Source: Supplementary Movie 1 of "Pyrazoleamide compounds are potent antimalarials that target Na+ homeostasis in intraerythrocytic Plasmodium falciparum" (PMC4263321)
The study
The authors test pyrazoleamides on the human malaria parasite Plasmodium falciparum, study resistant lines, and film live parasites inside red blood cells with or without the compound PA21A050.

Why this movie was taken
It is the untreated control, with no compound added, for a companion movie of treated parasites. Synchronized 3D7 line parasites in red blood cells were attached to a concanavalin A-coated glass-bottom dish and kept at 37 °C in 5% O2, 5% CO2, 95% N2. Imaging is phase contrast with a 100x objective and autofocus; there is no fluorescent marker. One image was taken every 30 min. Three different parasitized cells are shown one after another, not side by side, lasting 1050, 1500 and 1470 min; the printed clock should restart with each. They do not all start at the same parasite stage. No scale bar is given; the authors take a red blood cell as 8 µm across.

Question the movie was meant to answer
What do untreated parasites and their host red blood cells look like over time under these imaging conditions?

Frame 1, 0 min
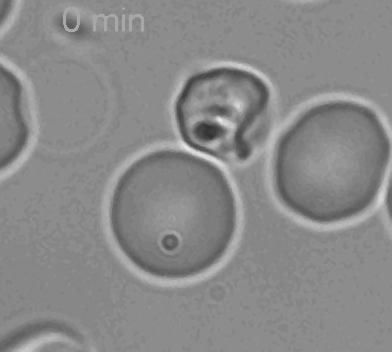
The system is *Plasmodium falciparum* living inside human red blood cells, which have no nucleus and cannot replace what the parasite consumes. From other work, a merozoite invades, sits in a vacuole as a ring, and grows into a trophozoite that digests haemoglobin and crystallises the released haem as hemozoin. It then divides into a schizont and bursts out, about 48 h after invasion. Pathways the parasite installs in the host membrane let nutrients in but also let sodium leak in, and the parasite pumps sodium out of itself with PfATP4 (PMC3574224). Digesting more haemoglobin than it needs is thought to delay osmotic lysis of the host (PMC2659444). This untreated sequence asks what growth, host shape and rupture look like without drug, so that changes under PA21A050 can be judged against it.

One cell here clearly carries an advanced infection: a compact dark mass, most likely hemozoin, lies in a mottled interior, so much haemoglobin has probably been digested. Its host is small, about 6 µm, and angular with a folded arm, so it may be a distorted late-stage cell or already a failing one; a single frame cannot decide.

The red cell touching it is round, about 8 µm wide and evenly filled with haemoglobin. A small dot with a sharp concentric fringe lies over it, which looks more like a particle than a ring-stage parasite, so it is no evidence of infection unless it moves with the cell. Both smooth cells look uninfected.

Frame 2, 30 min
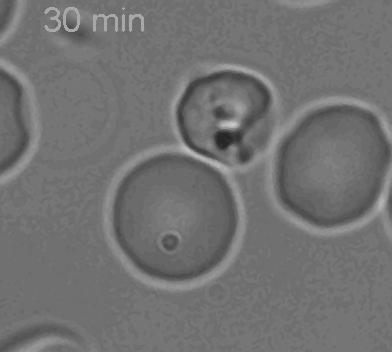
The parasite in the advanced infection is rearranging its interior while its host keeps its shape. The probable hemozoin mass has shifted about 1 to 1.5 µm, from beside the cell edge to the base of the folded arm, and the mottling around it has changed too. The host outline has barely altered, so the pigment moved within the cell rather than the whole cell rolling over. Hemozoin sits in the digestive vacuole, so the vacuole has probably been displaced through soft parasite cytoplasm. This favours a living parasite, although passive drift in a failing one would look similar. The mass looks darker and more sharply defined, but a focus shift could do that, so it is not evidence of new crystal.

A pale strip lies outside the arm, so the arm may be an internal fold or the parasite's border, with thin host cell beyond it.

The touching red cell has drifted about 0.2 µm while the fringed dot over it has not moved, so the dot is probably dirt in the optics; the cell itself still shows no infection.

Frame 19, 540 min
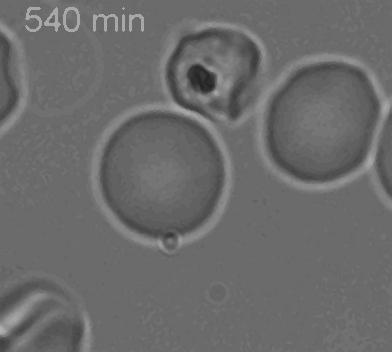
The parasite is still rearranging its interior after nine hours, while its host has neither swollen nor burst. The hemozoin leaves the base of the folded arm by 120 min and then stays in the opposite half of the cell. There it shifts by smaller steps, looks broad, then lobed, and ends as a compact mass about 2 µm across. This repeated repositioning makes a living parasite with a mobile digestive vacuole more likely, though drift in a failing cell is not excluded. Changes in focus may affect the pigment's apparent size, so they do not show crystal growth. A gathered pigment mass would suit a parasite heading into schizogony, but no merozoites can be made out. The host keeps its 6 µm width and its fold, so its volume is probably still regulated.

The red cell it touches has drifted more than 2 µm past the fringed dot, which confirms the dot as dirt. That cell keeps its 8 µm width and even haemoglobin and shows no infection.

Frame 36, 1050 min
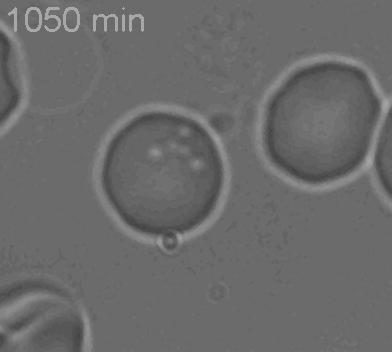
The parasite has completed schizogony and burst its host between 720 and 750 min, and at least one of its progeny has almost certainly entered the red cell it was touching. Up to 720 min the hemozoin stays compact and roughly central in a lumpy interior, while the folded arm softens and the host becomes rounder. At 750 min the infected cell is gone and several dark, round bodies about 1.2 to 1.4 µm wide lie around its former place, most likely free merozoites. One sits against the neighbour's edge; by 780 min the others have left and that one has faded to a grey smudge, perhaps a merozoite that failed to enter.

The smooth neighbour turns angular and loses about 4% of its projected area at 750 min, rounds up by 780 min, but stays 6 to 8% smaller than before. In other work, invasion is usually followed by such crenation and shrinkage (PMC7644091), and ring-infected cells lose membrane area (PMC3610737).

Pale parasite cytoplasm displaces haemoglobin inside it from 780 min: a branched form, a single ring at 810, a ring with a tail at 930, a branched form at 990 and separate spots at 1020 to 1050 min. One amoeboid ring that changes shape between images explains this best, though a second invader is not excluded. In other work, young parasites become amoeboid within minutes of entry (PMC12116788). No pigment is visible in the new host.

The earlier doubt about a failing parasite can be dropped: it was a viable late stage.

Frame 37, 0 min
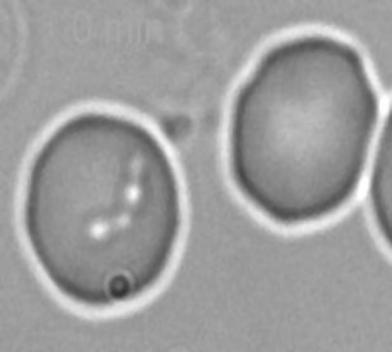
The clock has restarted, so this is the movie's second sequence, and its parasite is at an early, probably ring-stage, point. The infected red cell and its neighbour match the last field, with the same cell contact and smudge between them, so this is probably the newly invaded cell enlarged. The parasite's shape matches none of that cell's images from 780 to 1050 min, so this sequence probably starts after them, at least five hours after invasion.

The parasite appears as two pale bodies, each about 1 µm wide, joined by thinner stretches into a bent chain roughly 4 µm long. Parasite cytoplasm probably displaces haemoglobin there. The linked form suits one amoeboid ring extending arms, although several rings lying close together would look similar.

No hemozoin is evident; the dark dot is the fixed dirt. The host is still smooth and full of haemoglobin. Both red cells look similarly elongated, probably from image rescaling rather than infection.

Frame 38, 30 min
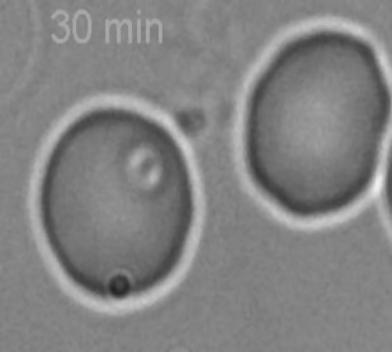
The young parasite has probably pulled in its extended arms and rounded into a compact ring, all within half an hour. The 4 µm chain is gone. In its place, at the end of the host nearest the outside smudge, lies one oval body about 1.5 to 2 µm long, with a pale, uneven rim around a darker centre. From other work, ring stages switch between amoeboid and rounded forms (PMC12116788), so host haemoglobin seen through a thin or hollow middle could explain the dark centre. It need not be hemozoin.

This change favours a single parasite, although a second ring may have moved up against the first or out of focus.

The host keeps its smooth outline, size and even haemoglobin, so the parasite's remodelling has not visibly disturbed it. The neighbouring red cell still shows no infection.

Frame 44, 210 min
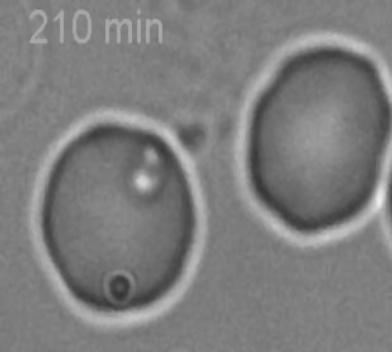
The parasite is cycling between a compact ring and an amoeboid form, so the rounding seen at 30 min was a passing state and not the end of settling in. By 60 min it has put out an arm. At 90 min it appears as three pale spots strung along the host's edge, and at 120 min as a ring near the middle of the host with an arm about 2 µm long. By 150 min it has compacted again, and at 180 min it is a clean ring about 1.6 µm wide. It now shows as one bright body with a smaller one beside it, probably a renewed extension or a tilted cup.

The continuous ring-and-arm forms and the return to a single ring strengthen the case for one parasite. Parasite actin may drive the reshaping, though nothing here tests that. The ring's centre matches the host's tone, as expected for haemoglobin seen through a thin middle.

The parasite shows no clear net growth or hemozoin, so this is still an early ring. The host becomes slightly more angular, but so does its uninfected neighbour, so infection need not be the cause.

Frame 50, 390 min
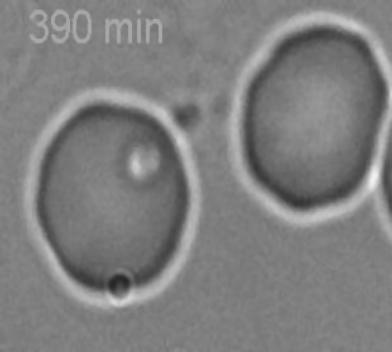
The parasite holds a compact ring form for longer than before, then briefly stretches out and gathers itself in again. From 240 to 330 min it stays an oval ring about 1.5 by 2 µm, then at 360 min it lies as a 3 µm bar just inside the host membrane. By 390 min it is a compact, unevenly bright body again. The bar may be an amoeboid extension or a thin cup seen edge-on. A dark dot in the ring's middle is probably enclosed haemoglobin; it does not persist as a distinct grain, so it is weak evidence for hemozoin.

The host crenates at 330 min, its edge becoming scalloped, and is smooth again by 360 min. Its neighbour stays smooth, so a dish-wide osmotic change is unlikely. A brief ion, calcium or membrane disturbance is possible, perhaps linked to the parasite's reshaping. In other work, merozoite contact also causes transient crenation, but no new parasite is visible. The recovery suggests the host still controls its shape.

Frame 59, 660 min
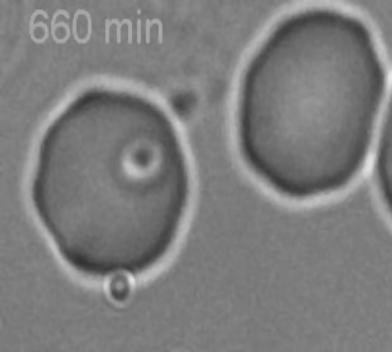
The parasite is still an early ring, and until 630 min it remodels in place instead of roaming through its host, shifting by no more than about 0.4 µm between images. It alternates between an open ring at 420 and 570 min and a compact, filled body at 480 and 540 min. At 600 min it draws out into a larger and a smaller lobe, and by 660 min it is again one ring, thicker on one side, that has moved nearly 1 µm away from the end of the host beside the smudge. The filled views may be a cup turned or closed up. The quick return to one ring fits a single stretched parasite better than division, which would be far too early.

The ring is now about 2 µm wide, against roughly 1.6 to 1.7 µm before, so it may have begun to grow slowly, though tilt could account for this. Its centre looks darker than the surrounding host, probably enclosed haemoglobin with phase-contrast edge effects; first pigment is possible but unproven.

The host keeps its size and haemoglobin and becomes only slightly more angular, with no return of the scalloping. The neighbour remains visibly uninfected.

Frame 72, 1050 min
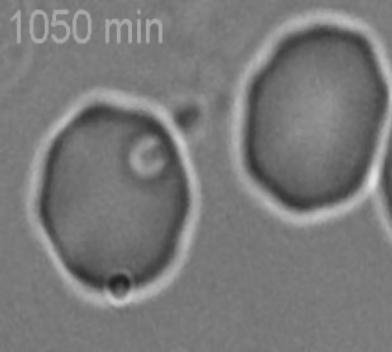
The parasite is still a ring about 18 hours into this sequence, and it alternates between a compact cup and renewed amoeboid stretching. It is lobed at 720 min, then draws out at 750 min into a curved bar about 3 µm long while shifting roughly 1.5 µm along the host. It is an oval ring again at 780 and a U at 840. A second excursion follows: it lengthens and moves more than 1 µm at 870, becomes a 3 µm body with a thin tail at 900, and returns to a compact arch at 930 min. From then it stays near the host's edge, as a short crescent at 990 and a C opening toward the membrane at 1050 min. Roaming has therefore not ended, and these long forms are reversible reshaping, not division.

The gap in the U and C joins the centre to the surrounding host cytoplasm, which supports enclosed haemoglobin rather than hemozoin as the cause of the dark centre. Whether the cup takes up haemoglobin through this mouth cannot be seen.

The compact parasite still measures about 1.5 to 2 µm, so the slow growth I suggested at 660 min is not supported. In other work the ring stage lasts about 20 h (PMC10732439). If this is the cell invaded in the first sequence, more than 22 h have passed, so development may be slow here.

The host keeps its haemoglobin and nearly its size; both it and its neighbour stay slightly angular, so infection need not be the cause.

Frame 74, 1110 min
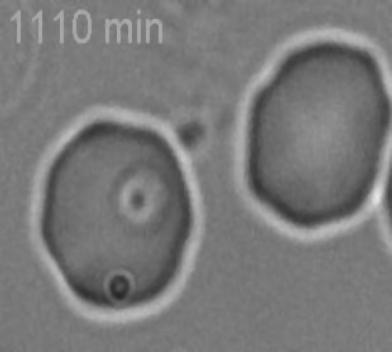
The parasite has closed its open cup into a thick-walled ring and moved about 1.2 µm inward from the host's edge, with most of that shift in the second half hour. At 1080 min it is still near the edge and appears as a large and a small pale lobe separated by a dark line, probably the cup folded or turned on its side. By 1110 min a continuous rim surrounds a dark centre well under 1 µm wide. The quick return to one ring again argues against division.

The rim may have thickened, with the cytoplasm closing around a smaller pocket of host haemoglobin, or the cup may now face the viewer. The ring measures about 2 to 2.4 µm with a diffuse outer edge, so slight growth is possible, but tilt or defocus could produce it. The dark centre could be first pigment, but enclosed haemoglobin remains likelier unless it persists as a separate grain.

The host keeps its size and haemoglobin, and its neighbour remains visibly uninfected.

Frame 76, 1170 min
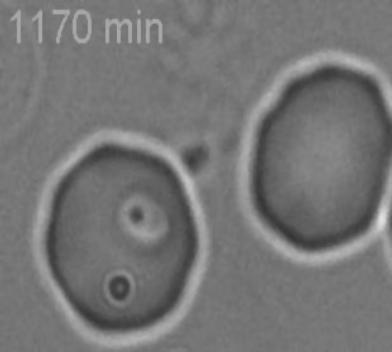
The parasite is still mobile and probably nearing the ring-to-trophozoite transition, with a compact dark compartment now standing out inside it. Relative to its host, it moves about 1.5 µm to the membrane nearest the outside smudge by 1140 min, then returns almost to its starting place by 1170. This round trip shows that the parasite is not anchored in the host, though whether it propels itself or is carried by host movement is unknown.

The dark spot, roughly 0.5 µm wide, travels with the parasite and becomes off-centre, while pale cytoplasm broadens on the other side around a greyer patch. Its persistence makes early hemozoin in a young digestive vacuole more plausible than I judged at 1110 min, but a sealed pocket of haemoglobin could look the same. Continued darkening or jiggling within a vacuole would favour pigment.

The body is about 2 by 2.5 µm, at most slight growth. The host keeps its volume and visible haemoglobin, and the neighbour remains apparently uninfected.

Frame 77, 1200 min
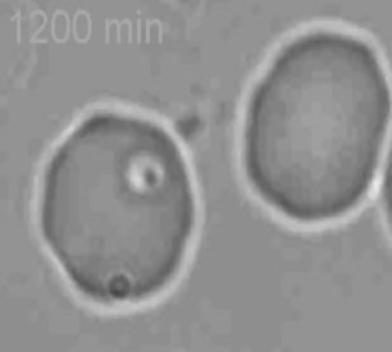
The parasite has drawn into a more compact, rounded body and moved roughly 0.8 µm relative to its host, back toward the membrane nearest the outside smudge. Its dark compartment has changed sides: it now lies on the flank facing the nearby host edge, with the thickest pale cytoplasm opposite. Either the whole parasite turned or the compartment shifted through its cytoplasm; images half an hour apart cannot separate these.

The spot is still distinct and about 0.5 µm wide after this rearrangement, so it is probably a lasting part of the parasite. That modestly supports a young digestive vacuole with first hemozoin, but it looks no darker, and haemoglobin enclosed by a tilted cup remains possible.

The body is now only about 1.8 to 2 µm across, so the broader form at 1170 min was probably spreading or tilt, not growth. Host and uninfected neighbour both look paler, which points to imaging rather than haemoglobin loss; the host keeps its size and shape.

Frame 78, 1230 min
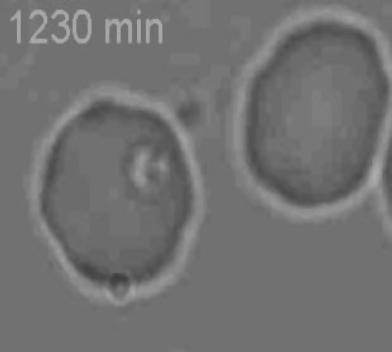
The parasite has probably loosened from a compact body into an open cup or broken ring while staying almost in place, within about 0.5 µm of its earlier position relative to the host. Its pale cytoplasm now forms a long, thick crescent on the side facing the host's centre and a smaller patch on the side nearer the membrane, with gaps between them. This most likely reflects the same thin, flexible cup bending or tilting. The two pale parts are no evidence of division.

The central compartment keeps its off-centre position but has become grey and poorly bounded, so the case for hemozoin I made at 1200 min is weaker. Dense pigment should stay dark, whereas haemoglobin in a reopened cup would blend with the host. The whole field is duller and softer, however, so defocus could hide a small crystal.

The parasite remains about 2 µm across, without clear growth. The host keeps its size and shape, and its neighbour still shows no infection.

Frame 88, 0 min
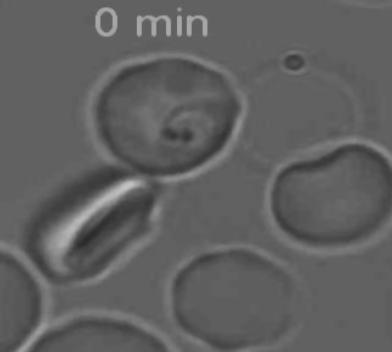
The parasite in the second sequence ends as a late ring or, at most, an early trophozoite, still mobile and with its host intact. From 1290 to 1470 min it is a broad oval of about 2.3 to 2.6 µm lying nearer the host's middle, and it shifts by up to 1.6 µm between images. A dark spot of about 0.6 µm stands out at 1290, 1320, 1410 and 1440 min, changes sides, and is faint at 1350, 1380 and 1470. At 1500 min the parasite has moved back more than 1 µm toward the end of the host beside the smudge and closed into a ring only about 1.8 µm wide, with a small dark centre. The broad form was therefore at least partly spreading, and lasting growth is not shown. A spot that keeps returning would suit a small hemozoin grain moving through focus, so I retreated too far from pigment at 1230 min, though enclosed haemoglobin remains possible.

The restarted clock begins the third sequence, in a different field with an older parasite. Its pale, curved body carries two adjoining dark grains, probably hemozoin in the digestive vacuole, fitting a trophozoite. The host remains well filled and nearly round apart from one slight corner. The faint empty outline beside it is probably a lysed red cell ghost, its cause unknown. The bright, folded neighbour is probably deformed or on edge; its infection status is unclear.

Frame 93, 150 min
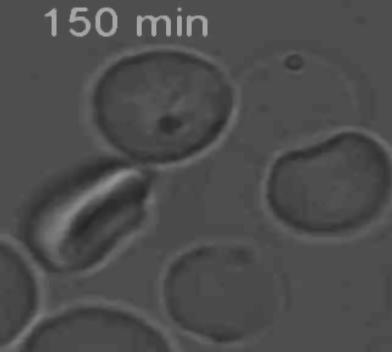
The trophozoite has probably gathered its hemozoin into one cluster inside the digestive vacuole. The two grains seen at the start appear as a single dark spot by 30 min, look lobed again at 60 to 90 min, are densest at 120 and are broader and paler at 150, about 1.2 µm wide. This suggests loosely packed crystals turning or tumbling within a vacuole; focus could explain the varying darkness, so new crystal growth is not shown. The cluster stays within about 0.3 µm of its place in the host, so the vacuole barely migrates, unlike the roaming ring of the second sequence. The parasite's curved outline becomes harder to trace, leaving its growth unmeasurable.

The host keeps its size and haemoglobin, and its slight corner softens, so nothing suggests swelling or leakage. A pale red cell below shows a broken rim with dark patches on its margin. It may be losing haemoglobin or lifting from the dish, and it has no evident parasite.

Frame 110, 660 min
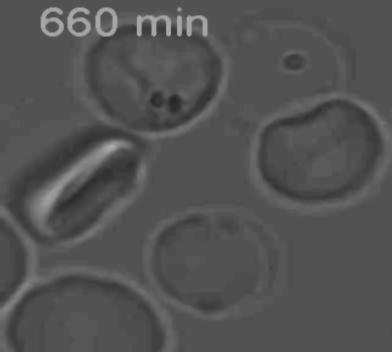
The trophozoite is probably expanding through its host while its digestive vacuole, which hardly moved before, becomes mobile. Up to 360 min the hemozoin stays near its earlier site. By 390 min it has jumped about 2 µm to the host's edge and it remains on that side until 540 min, at 450 min joined to the edge by a thin dark strand. By 570 min it has moved back inward by about 1.5 µm as a double grain with a satellite, touches the host's border near the folded neighbour at 630, and ends roughly 1 µm from its start. A thin line crossing the host toward the pigment is faint at 360, clear from 390 and persists to 660 min. It is probably part of the parasite's border, with pale cytoplasm on one side, though a fold in host or parasite membrane is possible.

The pigment ends as two dense grains about 0.8 µm wide, with a fainter third beside them. Continued haemoglobin digestion would add crystal, but separation and sharper focus could also explain this. I see no division.

The host neither swells nor empties, so its volume still appears controlled. The pale red cell below stays intact and now shows a double contour on one side, making progressive lysis less likely than an already haemoglobin-poor or lifted cell.

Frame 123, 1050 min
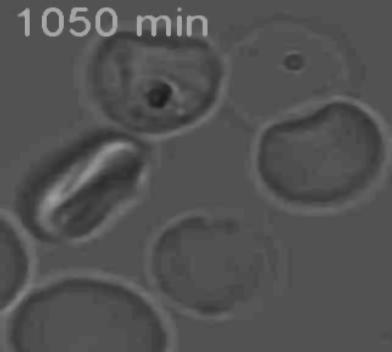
The parasite is probably maturing from trophozoite toward schizont, with its hemozoin now gathered into one dense mass. The separate grains of 660 min look merged at 720, double again at 750, then form one mass that stretches, briefly looks hollow at 900 and keeps small satellites, one of them well apart at 1020. By 1050 it is compact, about 1.5 µm wide, inside a pale rim that may be the digestive vacuole or partly a phase halo. Its greater darkness and size fit continued haemoglobin digestion, though packing and focus also contribute. No division or merozoites are visible.

The long line across the host persists to 1020 min, joined from 990 by broader pale bands, and by 1050 is replaced by a curved contour and a more mottled interior, as if the parasite's border has shifted or a fold has relaxed. From 990 min the host flattens, even dents slightly, on the side away from its folded neighbour. It neither swells nor bursts, so this looks like altered shape, perhaps from membrane stiffening or volume loss, rather than lysis.

The folded neighbour shortens abruptly at 750 min, so its shape is unstable well before anything else touches it.

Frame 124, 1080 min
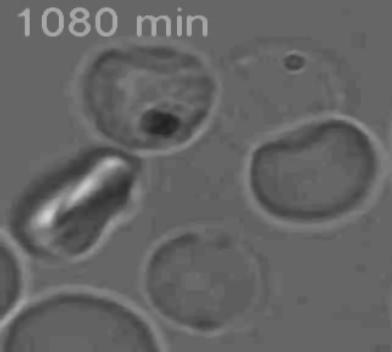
The parasite is still rearranging inside an intact host, and its hemozoin has moved about 1 µm relative to that host, toward the membrane nearer the folded neighbour. The mass is now broader and more angular, roughly 2.3 by 1.7 µm. Half an hour is short for that much new crystal, so the packed crystals have more likely turned or spread within the digestive vacuole, with sharper focus contributing. The surrounding cytoplasm looks lumpier, which would suit a parasite approaching schizogony, but no separate daughters can be made out.

The host's flattened, dented side has rounded out by roughly half a micrometre, leaving a fainter inner contour, while the cell's width is unchanged. This looks like relaxation of a bend or a slight tilt rather than swelling. The lasting membrane stiffening or volume loss I suggested at 1050 min is therefore less likely, and an apparently uninfected red cell nearby is also indented, so infection need not cause such dents.

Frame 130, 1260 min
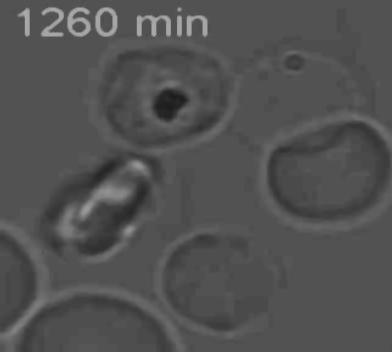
The parasite probably continues toward schizogony, with its hemozoin moving off the host's edge and settling near the centre. Until 1170 min the mass shifts back and forth by 1 to 1.5 µm along the side facing the folded neighbour and briefly touches the host border there. From 1200 min it moves steadily inward and ends about 0.5 µm from the host's centre. It becomes a compact lump about 2 µm across, no clear gain since 1080, with a pale rim that is probably the digestive vacuole, though phase halo contributes. Crystals gathered around one centre fit an early schizont, where daughters later form around the pigment, but no merozoites are distinguishable and a large late trophozoite remains possible.

The host becomes more angular by 1260 min but keeps its width, without swelling or rupture. The folded red cell shortens and twists abruptly in the last half hour; with no recognisable pigment, its infection status stays open, and tilting or further wrinkling could explain it.

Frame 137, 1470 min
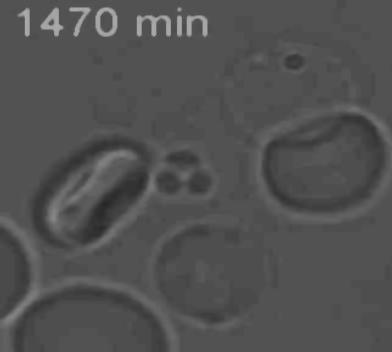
The parasite has finished schizogony and burst its host between 1260 and 1290 min. The intact infected cell is replaced by scattered dark bodies of about 1 to 1.5 µm, most likely merozoites, while a dense, round mass just over 2 µm wide lies apart. That mass is probably the residual body carrying the hemozoin; it drifts off and is gone by 1350 min. The "early schizont or large trophozoite" reading at 1260 min was therefore too young: that cell must have been a nearly mature schizont.

Several merozoites probably remain clustered beside the folded red cell from 1320 min, as three or four round bodies that rearrange but never disperse. In other work about 80% of *P. falciparum* invasion occurs in the first ten minutes (PMC6033891), so these have probably failed.

The folded cell crenates strongly at 1320 min and smooths by 1350, when a round dark spot appears in it; a larger ring-like mark follows at 1380 and several at 1410 and 1440 min. The order, rupture then crenation, recovery and ring-like marks, repeats what the first sequence showed between 750 and 810 min, so invasion is plausible. Its wrinkling began before rupture, however, and the marks become slit-like by 1470, so membrane folds remain possible.

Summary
*Plasmodium falciparum* grows by digesting its host red cell's haemoglobin and storing the haem as hemozoin, then divides and bursts out to invade new cells. No single cell is followed through this whole cycle; three sequences cover parts of it.

In the first, an advanced parasite moves its hemozoin about, gathers it roughly centrally by 720 min, and bursts its host by 750 min, when free merozoites are visible. The adjoining red cell is crenated at 750 min, round again at 780, and then contains a pale, amoeboid ring, so invasion is almost certain.

The second sequence probably follows that new host. Its ring switches between stretched, ring and cup forms throughout, with excursions as late as 900 min, spreads to a broad oval of about 2.5 µm from 1290 to 1470 min, and is a compact 1.8 µm ring again at 1500. A recurring dark spot may be first hemozoin.

In the third, a trophozoite's hemozoin is nearly still until 360 min, jumps to the host's edge by 390, condenses by 1050 and moves centrally by 1260. The host ruptures before 1290 min, releasing probable merozoites, several of which remain clustered outside cells at 1470.

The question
The movie answers this partly. Untreated parasites remain active, keep changing shape and, in two of three sequences, reach rupture with release of free bodies (first, 720 to 750 min; third, 1260 to 1290 min). The second host stays intact to 1500 min. No host swells steadily. The newly invaded cell shrinks, by about 4% in projected area at 750 min and 6 to 8% afterwards, and the ring's host then changes by only about 2 to 3% over 25 hours. Hosts become at most angular, briefly scalloped (second sequence, 330 min) or dented (third, from 990 min). The small, folded first host was already distorted at 0 min.

This gives a baseline for judging treated cells, but it shows only three cells, has no marker for viability or volume, and cannot by itself show any drug effect. Normal development speed is also unproven, because the ring grew little in a day. A host in the companion treated movie also scallops, so scalloping alone would not mark a drug effect.

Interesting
The ring repeatedly remodels and moves within its host (second sequence, 30 to 1500 min). This could increase contact with haemoglobin or reflect actin-driven reshaping; in other work, a drug that disturbs actin blocks the amoeboid form without stopping replication (PMC12116788). I am confident of the shape changes, not the cause. Fast three-dimensional imaging of a cytosolic marker, with and without actin disruption, would test it.

Hemozoin lies within about 1 µm of the host's centre before both ruptures, and in the third sequence it moves there from 1200 min. Centring may mark daughter formation around the pigment or approaching egress. Confidence is low to moderate with two cells; DNA and merozoite-membrane markers, imaged every few minutes in many cells, would time it.

Host red cells crenate and recover within about 30 min, with three examples. The first (first sequence, 750 min) sits between merozoite release and the appearance of a ring, so invasion is the likely cause, as in other work (PMC7644091). The second (second sequence, 330 min) strikes a cell already infected, with no new merozoite in view, and its cause is unknown. The third (third sequence, 1320 min) lies beside probable merozoites and may be another invasion. Calcium imaging with labelled merozoites, and uninfected controls, would help.

